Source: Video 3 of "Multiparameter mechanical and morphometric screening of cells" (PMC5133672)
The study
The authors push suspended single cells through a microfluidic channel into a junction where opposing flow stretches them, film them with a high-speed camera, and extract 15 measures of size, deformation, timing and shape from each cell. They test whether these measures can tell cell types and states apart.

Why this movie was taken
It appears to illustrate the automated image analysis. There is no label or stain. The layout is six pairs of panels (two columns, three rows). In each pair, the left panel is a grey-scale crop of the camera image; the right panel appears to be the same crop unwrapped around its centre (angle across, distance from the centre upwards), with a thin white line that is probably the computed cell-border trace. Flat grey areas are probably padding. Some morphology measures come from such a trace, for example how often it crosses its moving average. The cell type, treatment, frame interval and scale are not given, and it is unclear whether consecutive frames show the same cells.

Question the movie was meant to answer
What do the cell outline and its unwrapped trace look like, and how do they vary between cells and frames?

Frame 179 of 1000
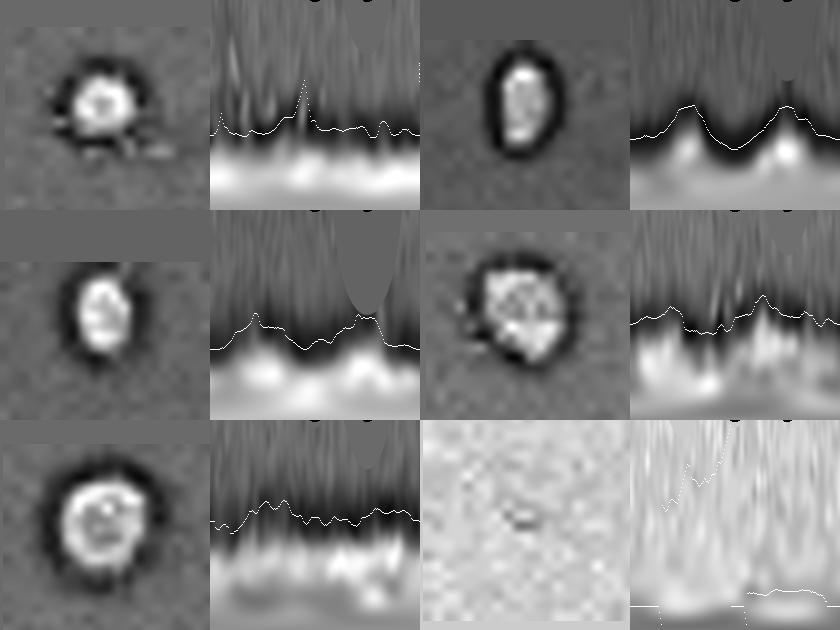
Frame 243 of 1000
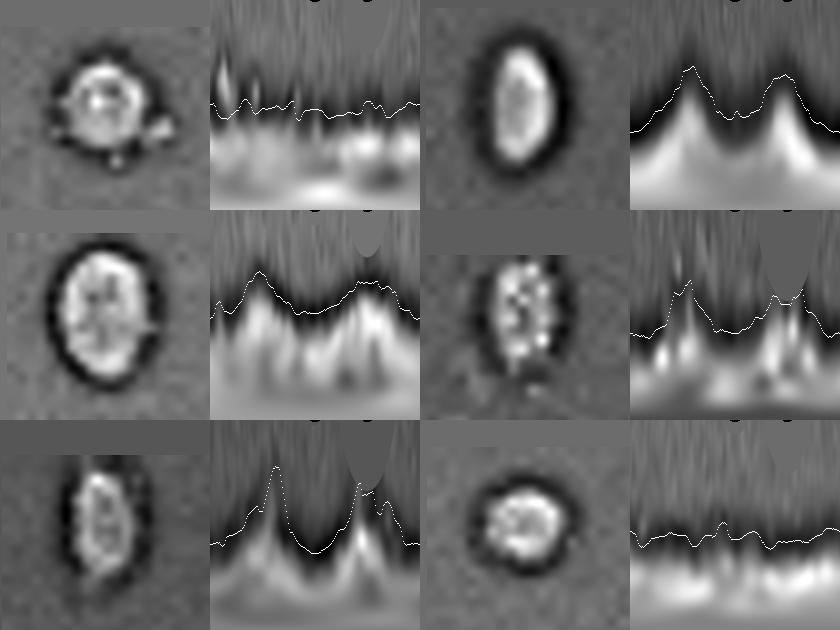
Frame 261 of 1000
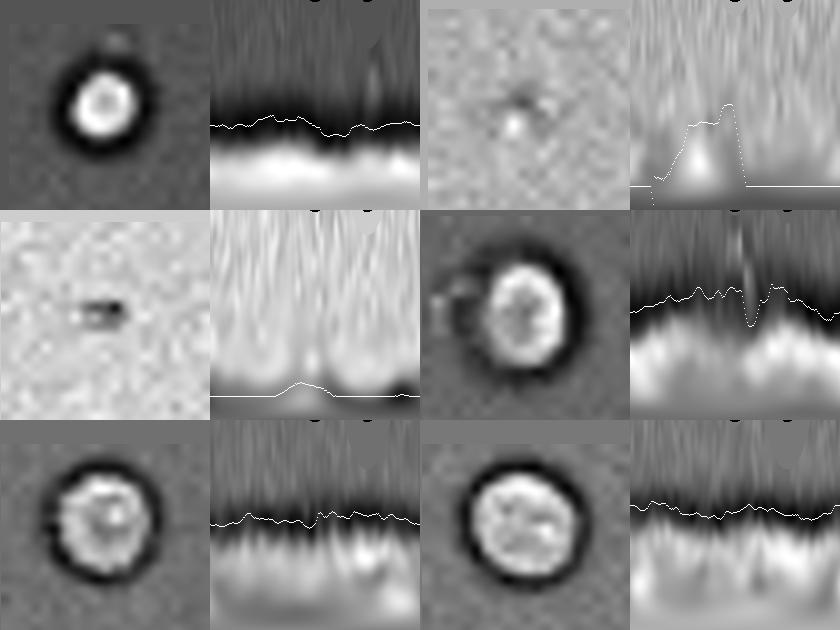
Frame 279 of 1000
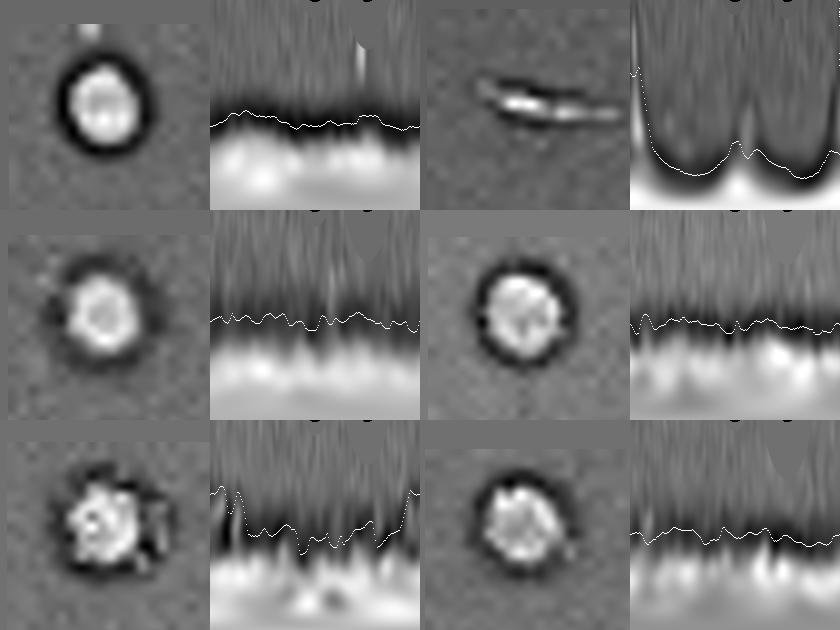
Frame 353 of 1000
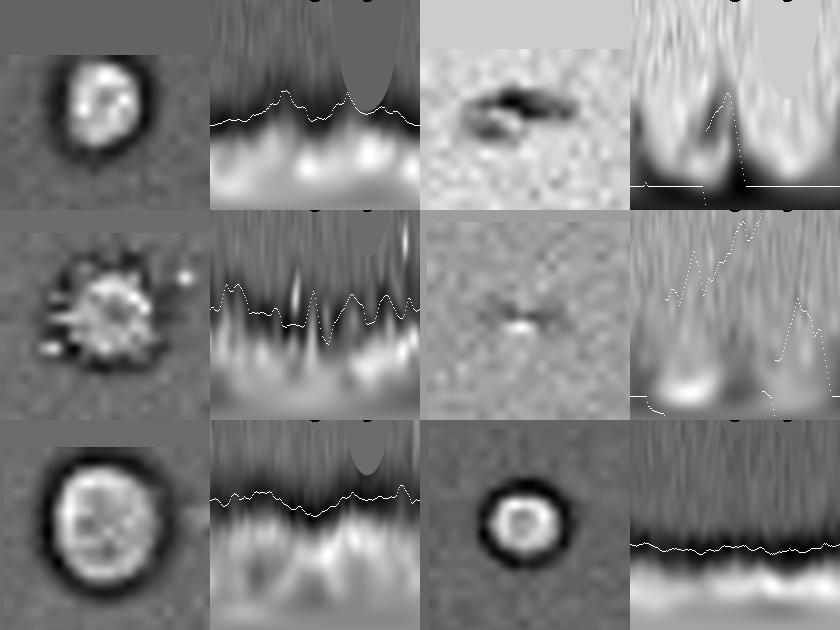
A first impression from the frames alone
Single cells are squeezed, partly released and squeezed again within one passage. Frames: several cells narrow, broaden and narrow again before being replaced; one ringed cell goes from about 1.8 to 1.1 to nearly 1.7. The background implies one stretch per cell. Inference: the cell swings across the junction's centre between the opposing streams, so some falls in aspect ratio would report its path rather than material relaxation. Rotation out of plane could also give apparent shortening.

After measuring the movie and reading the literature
Some cells are squeezed twice while swinging sideways
In 6 of 11 tracked cells passing through this stretching device, the cell was narrow on one side of the junction, regained width as it swung back across the middle, and narrowed again on the other side, so a fall in measured stretch may partly reflect its path or orientation and not only relaxation.

A deformability cytometer is usually described as stretching each cell as it meets opposing streams. The tests that would settle why some cells narrow, broaden and narrow again - a side view, flow tracers and stiff beads - cannot be run on these files, so the cause is untested.

The pattern itself is real. In the supplied movie it appears at two of the four cited sites, for example as height/width 1.85, 1.49, 1.52, 2.10 with the flat side of the cell flipping. At the second, the last frame may be another cell. A third site is weak and the fourth shows nothing in the odd frames available.

Videos 1 and 2 are uncropped and show the path at 2-microsecond steps. Cells overshoot the junction and swing from side to side. A rule-based count gave a mixed answer: of 11 midline crossings, 7 were broader than the neighbouring turns, which is no better than chance (p=0.55). The exceptions are first arrivals, when a round cell is squeezed at the midline itself. After the first turn, 7 of 7 return crossings were broader, in 6 of 6 testable cells and 6 of 11 tracked; this split was made after seeing the data. Four cells are clear, both pluripotent and differentiated. A pooled frame test agrees (Spearman 0.42, p=0.0006) but fails if the midline is placed at 306 pixels or beyond.

In nine hand-picked cells, one a tracking failure, the broadening cell kept its height (median 1.02 times) while width rose by about a third; height stayed about 1.2 times upstream. The stretch along the outlet was therefore not lost. Long-axis tumbling is disfavoured. Roll of a flattened cell about the outlet axis fits equally well as fresh squeezing, and a ringing response of the cell is not excluded.

The path is known: a simulation at Reynolds number 120 reports a spiral vortex and damped oscillations of rigid spheres, and states that earlier cytometry videos show beads, droplets and cells oscillating. What remains is the accompanying change of shape in a few cells. The source paper's five figures show size, deformability, timing and classification but no path or second squeeze, and the text passages read do not mention one; its supplementary text was unavailable. A related method counts falls in aspect ratio as relaxation. Whether that biases any published result was not tested. This is a modest measurement caution, not a new cell property.

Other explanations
1. Roll of a flattened cell about the outlet axis, seen edge-on then face-on. For: preserved height, median area x1.26-1.31 when broad. Against: nothing decisive. Not separable in one view. About 0.35 as the dominant cause.
2. Tumbling that shortens the long axis. For: none measured. Against: height ratio crossing/turn ranged 0.98-1.32 over the 11 crossings. About 0.05.
3. Viscoelastic relaxation or ringing after the first squeeze, coinciding with the swing. For: the effect is clear only after the first turn. Against: height stays stretched. About 0.15.
4. Segmentation, focus, or cell swaps. For: main frame 257, failed day-0 tracks, ring width varying with focus. Against: clear cycles are visible in consecutive raw uncropped frames. About 0.1.
5. Stagnation line moved by unsteady flow. For and against: no tracer, untested. About 0.1 as an alternative to a steady vortex.
These overlap and are not meant to sum to one.

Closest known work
Nearest: PMC10372015 (opened at passages), spiral vortex at Re 120 and damped oscillations of rigid simulated particles; it says Gossett's deformability-cytometry videos show beads, droplets and cells oscillating, and Zhang et al. saw glass beads oscillate. Same: the path. Differs: no cell shape. Left as new: the measured width change along that path in 6 of 11 cells, with height kept.
PMC6445007 (opened at passages): counts falls in aspect ratio as relaxation; passages read do not relate them to path.
PMC6428867 (opened at passages): strain against time in a cross-slot; position sets load, but no lateral swing in the passages read.
PMC5133672: source. Gossett 2012 and Zhang were not opened.

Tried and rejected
Claim that squeezing is always strongest at turns: rejected, 7 of 11 and first arrivals are narrow at midline. Claim that a broad cell exceeds its upstream area: p=0.027, 0.098, 0.16 at three thresholds, so dropped. At the loosest threshold one clear cell weakens (other2 104: 1.55, 1.20, 1.27) and two upstream fits fail. Padding as vertical position in the main movie: erratic (32, 0, 33, 8 px). Alternative segmentation fragmented thin day-0 cells and moved some peaks by a frame (frame 33 rather than 34 in the first day-14 cell), so exact phase is uncertain to about one frame. Track other1 97-128 failed; other1 52 is irregular; other2 169 and 226 had no testable return crossing in a check because of edge cuts; other1 266 (a small particle) was not included.

